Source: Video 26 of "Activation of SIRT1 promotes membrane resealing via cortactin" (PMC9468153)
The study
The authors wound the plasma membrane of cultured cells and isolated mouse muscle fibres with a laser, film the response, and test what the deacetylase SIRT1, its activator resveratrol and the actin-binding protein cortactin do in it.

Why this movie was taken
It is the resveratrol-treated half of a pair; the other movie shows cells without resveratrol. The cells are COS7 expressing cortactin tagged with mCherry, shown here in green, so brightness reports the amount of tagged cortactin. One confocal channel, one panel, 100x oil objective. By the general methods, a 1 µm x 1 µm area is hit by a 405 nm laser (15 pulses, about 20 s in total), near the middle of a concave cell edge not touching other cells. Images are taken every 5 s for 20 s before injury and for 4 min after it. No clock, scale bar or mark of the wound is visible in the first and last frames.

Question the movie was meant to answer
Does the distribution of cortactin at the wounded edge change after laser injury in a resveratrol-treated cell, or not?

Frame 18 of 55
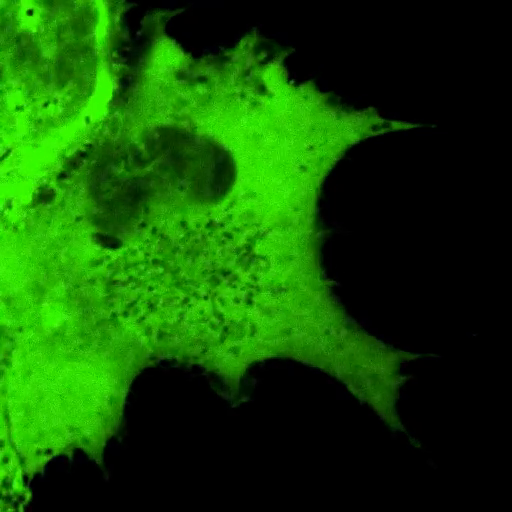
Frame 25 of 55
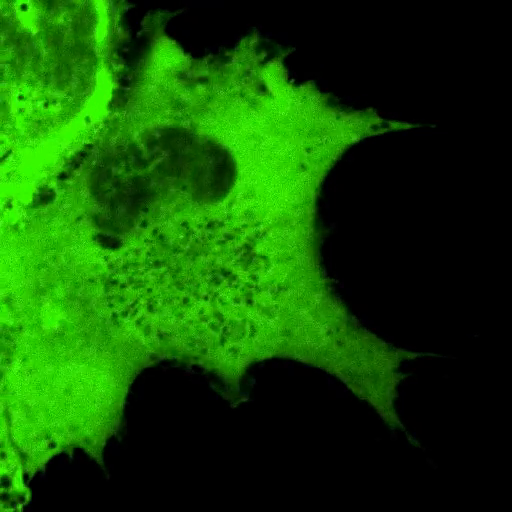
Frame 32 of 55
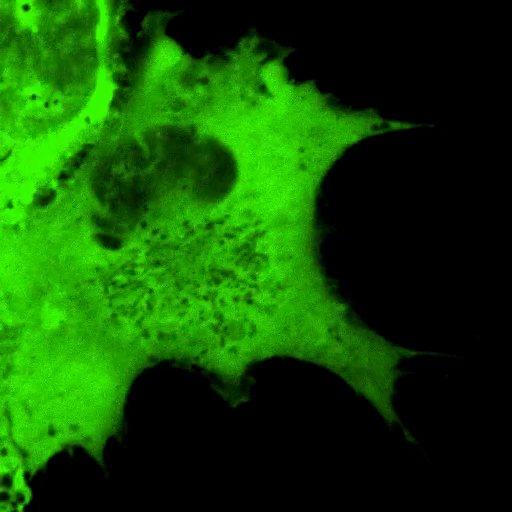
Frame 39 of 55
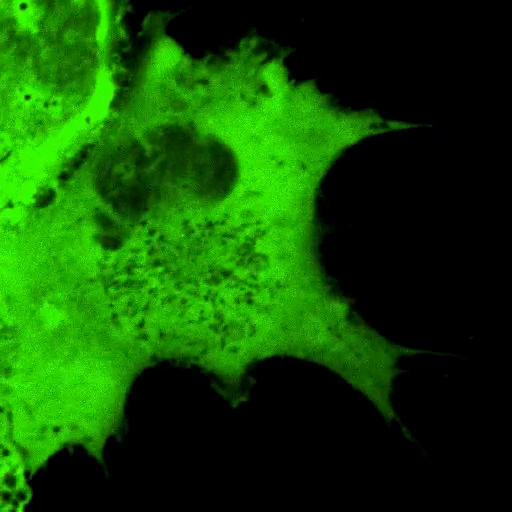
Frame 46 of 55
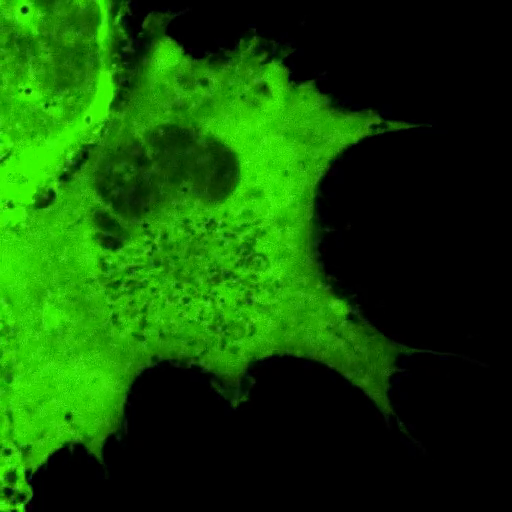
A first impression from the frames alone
Edge advance comes before the cortactin focus by about a minute. Frames: the bleached arm has mostly refilled by frame 18, when a dim cortactin-poor strip is already moving past the old edge. A patch is distinct only around frame 32, exceeds nearby cytoplasm around frame 39 and is compact by frame 46. Known: cortactin binds and stabilises Arp2/3-branched actin. Inference: soluble supply does not set the timing. The focus may need binding sites made during the protrusion, so cortactin could act in late cortex stabilisation or remodelling rather than in early resealing.

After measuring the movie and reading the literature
Wound edge moves first, bright spot comes later
In the one drug-treated cell available, the wounded edge starts moving outward within a few frames of the laser hit, while a bright spot of the actin-binding protein cortactin rises above its surroundings only about 30 frames later, so some of the early brightening seen by a fixed measuring spot comes from the edge moving into it.

Nothing in this movie separates cortactin binding from local thickness, and there is only one resveratrol-treated cortactin cell. Every claim below is about that cell unless stated.

The laser hit falls between frames 5 and 6, and the lower arm bleaches. Measured against local brightness, so that bleaching does not shift the line, the margin moves beyond its pre-injury range from frame 8 or 9 at the later patch and from frame 18 nearer the arm. Two unwounded stretches recede. Brightness that follows the edge stays at or below its old level through frame 34; the patch exceeds the cytoplasm around frame 39 and reaches 1.37 times by frame 55. So the reader's order is right in 1 of 1 cell, but the lead is about 30 frames, not 14, and the strip is not unusually cortactin-poor until about frame 30. Against a clean story, one stretch advanced and fell back, and another was already drifting outward slowly before injury.

The consequence is about measurement. Ten regions fixed near the edge all rise above pre-injury brightness by frame 24, while edge-following bands do not. The mildest resembles the early part of the published resveratrol curve, but all ten overshoot its 117%. The authors' region was not reproduced, so 0 of 11 of their cells are tested.

The patch may be a bump. In the single two-colour SIRT1-GFP cell a wound blob is bright in both colours, with cortactin-to-GFP near that of cytoplasm up to about frame 30; afterwards two ways of measuring disagree. SIRT1 may also bind cortactin, so this is suggestive only.

The paper does report protrusions at wounds, like small lamellipodia, as its reason for studying cortactin. Its Fig. S5 shows the opposite order, actin first and protrusion later, in a C2C12 muscle cell. That is the nearest known result. It does not contradict this cell, which is another type imaged for another protein, but it warns against generalising. A late actin programme after sealing is also known in HeLa. What is left as new is the edge-before-cortactin order in one COS7 cell.

The reader's inference is partly supported: bulk supply does not set the timing, since refill ends by frames 8-10. That protrusion makes binding sites, or that cortactin acts after resealing, is untested. The clock is uncertain, since the figure's '120 sec' inset resembles frames 40-44. Deciding step: re-measure the 11 cells with an edge-following region and an inert cytosolic marker.

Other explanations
(1) The patch is a thicker bump, ruffle or bleb (0.45). For: single channel; dark hole and fragments beside it; in 1 of 1 two-colour SIRT1-GFP cell the blob is bright in both colours, cortactin/GFP relative to cytoplasm 0.98-1.04 in frames 16-30 or 0.92-1.00 in frames 18-32. Against: a check rises to 1.01-1.17 after frame 30, while a check falls to 0.80-0.93, so the late ratio is unresolved; a region fixed on the blob rises somewhat more for cortactin than GFP (243 v 205% at frame 32); SIRT1-GFP may bind cortactin; the main patch is brighter than the thick interior (1.37 times). The ratio can detect a difference: nucleus 0.76-0.81. (2) Protrusion makes cortactin binding sites, the reader's idea (0.3). For: order. Against: order is not cause; Fig. S5 gives actin before protrusion in another cell type. (3) Edge motion unrelated to the wound (0.2). For: slow pre-injury drift at (350,315). Against: stationary at (340,300) and (365,327) before injury; unwounded stretches recede. (4) Late bleach recovery (0.05): refill ends about 25 frames earlier. (5) xy drift or saturation (<0.05): excluded. A focus step at 30-31 is possible but follows the advance.

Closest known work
Nearest: PMC9468153 itself (opened), Fig. 6c for the cortactin patch in this cell and Fig. S5 for wound-site protrusion. Left as new: in this one COS7 cell edge advance precedes the cortactin patch, the reverse of the actin-then-protrusion order in S5, and a moving edge raises fixed-region signal without enrichment. PMC6636100 (opened): HeLa; dye-uptake rate normal 20 s after ablation, wound F-actin above baseline only after 6 min, signal divided by same-cell controls. Same: late cytoskeletal build-up. Differs: basal wounds, F-actin, no cortactin. PMC8509258 (opened by keyword): review of resealing and cortex restructuring; no cortactin passage found. PMC3762189 (abstract only): cortactin stays bound at branch junctions; not wounds. PMC9564287 (abstract only): wound actin proteins arrive at different times in Dictyostelium.

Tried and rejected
Drift and saturation as causes. Slow bleach recovery for the late focus. Edge onset as a threshold effect of bleaching: rejected after repeating with a local relative threshold. Time matching of the '120 sec' panel: by eye only. Bleach minimum as wound locator in Video 23: not meaningful. DMSO edge timing: maximum green 55, too dim. First Video 23 ratio used a tracked peak that sometimes sat on the edge; repeated with four unmixing settings. My first draft's statement that the paper does not mention edge movement: withdrawn. Empty script output rerun as a check.

